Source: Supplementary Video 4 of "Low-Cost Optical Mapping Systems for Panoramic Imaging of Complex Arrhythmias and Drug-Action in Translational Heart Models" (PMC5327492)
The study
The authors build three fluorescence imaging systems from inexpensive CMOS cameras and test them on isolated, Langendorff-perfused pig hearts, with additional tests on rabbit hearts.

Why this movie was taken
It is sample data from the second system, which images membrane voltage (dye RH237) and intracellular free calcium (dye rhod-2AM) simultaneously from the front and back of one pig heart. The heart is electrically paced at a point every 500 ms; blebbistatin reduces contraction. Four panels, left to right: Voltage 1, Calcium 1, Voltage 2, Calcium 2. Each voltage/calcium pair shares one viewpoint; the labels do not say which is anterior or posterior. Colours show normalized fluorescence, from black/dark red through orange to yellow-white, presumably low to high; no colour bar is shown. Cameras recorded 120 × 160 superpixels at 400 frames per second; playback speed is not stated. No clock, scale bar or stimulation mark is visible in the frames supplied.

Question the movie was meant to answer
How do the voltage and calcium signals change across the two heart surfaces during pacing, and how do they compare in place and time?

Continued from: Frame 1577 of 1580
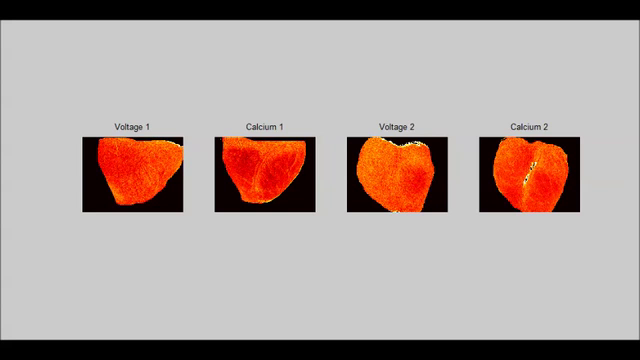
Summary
Pacing depolarizes myocytes near the base of view 1, at the tip of what is probably the pacing lead. Gap-junction current then recruits their neighbours, and each action potential triggers calcium release from the sarcoplasmic reticulum. Four beats start from this same patch, visible by frames 117, 493, 925 and 1325, recurring about every 400 movie frames. If that interval is 500 ms, each frame is about 1.25 ms. This is finer than the 2.5 ms camera interval, and the pattern of change between frames fits each camera frame being shown twice.

The wave crosses view 1 and probably wraps around the lateral wall into view 2, activating both surfaces in about 110 ms. In view 2 it seems to merge with a second limb arriving at the far lateral margin (by frame 181). After a plateau, view 1 repolarizes first except at its apical margin (frames 365, 769, 1153), and view 2 follows. RH237 is nearly level by about frames 417, 833 and 1233, while rhod-2 keeps falling through diastole, probably through SERCA and sodium-calcium exchange. The movie ends with view 2 still repolarizing (frame 1577). No extra focus, block or obvious alternation appears.

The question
The movie answers this partly: clearly for activation order, less so for recovery. Calcium follows voltage along the same route from view 1 to view 2 in every beat (frames 117–165, 541–569, 925–953, 1325–1353). At half-rise, calcium trails by roughly 9–15 ms across view 1 and 14–17 ms across view 2. This delay is stable over the four beats and includes dye kinetics and light scatter. Both signals recover without a sharp front, and calcium falls later and less evenly, as the three full recoveries show (to frames 417, 833 and 1233, then into diastole). Normalized signals give neither millivolts nor calcium concentration. The resting RH237 level also drifts upward through the movie, so its levels cannot be compared between beats, and motion and possible crosstalk limit local comparison, especially along the groove.

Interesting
First, recovery in view 2 does not follow activation. The late-activated side has shorter action potentials (about 260 ms to 80% recovery, against about 290 ms), so both sides recover together, and a patch on the early side also recovers early (frames 365, 769, 1153, 1577). Later-activated cells can be shortened electrotonically, but in pig wedges this effect was weak (PMC3792354). Regional repolarizing currents are therefore more likely, with moderate confidence. Moving the pacing site, with motion-corrected or ratiometric recording and microelectrodes, would test this.

Second, view 2's base on the late side releases calcium last mainly because it is activated last. Its calcium also trails voltage by slightly more than at the apex, about 16 against 11 ms. A longer delay at the base was reported in rat heart with the same dyes (PMC6876868). The difference is only about two camera frames, so my confidence is low. Faster cameras and myocytes isolated from each region would help.

Third, two fronts probably merge on view 2's late side: its far margin fires before the tissue just inside it in both dyes and all four beats. I am fairly confident of the timing, less of the route, since breakthrough from deeper muscle could look similar. In view 1, a strip beyond the groove activates almost at once, but not ahead of the front, so a separate breakthrough there is not shown. Pig Purkinje cells are found mostly in mid-myocardium as well as beneath the endocardium (PMC6370232), so transmural electrodes would be more decisive than endocardial ablation alone.

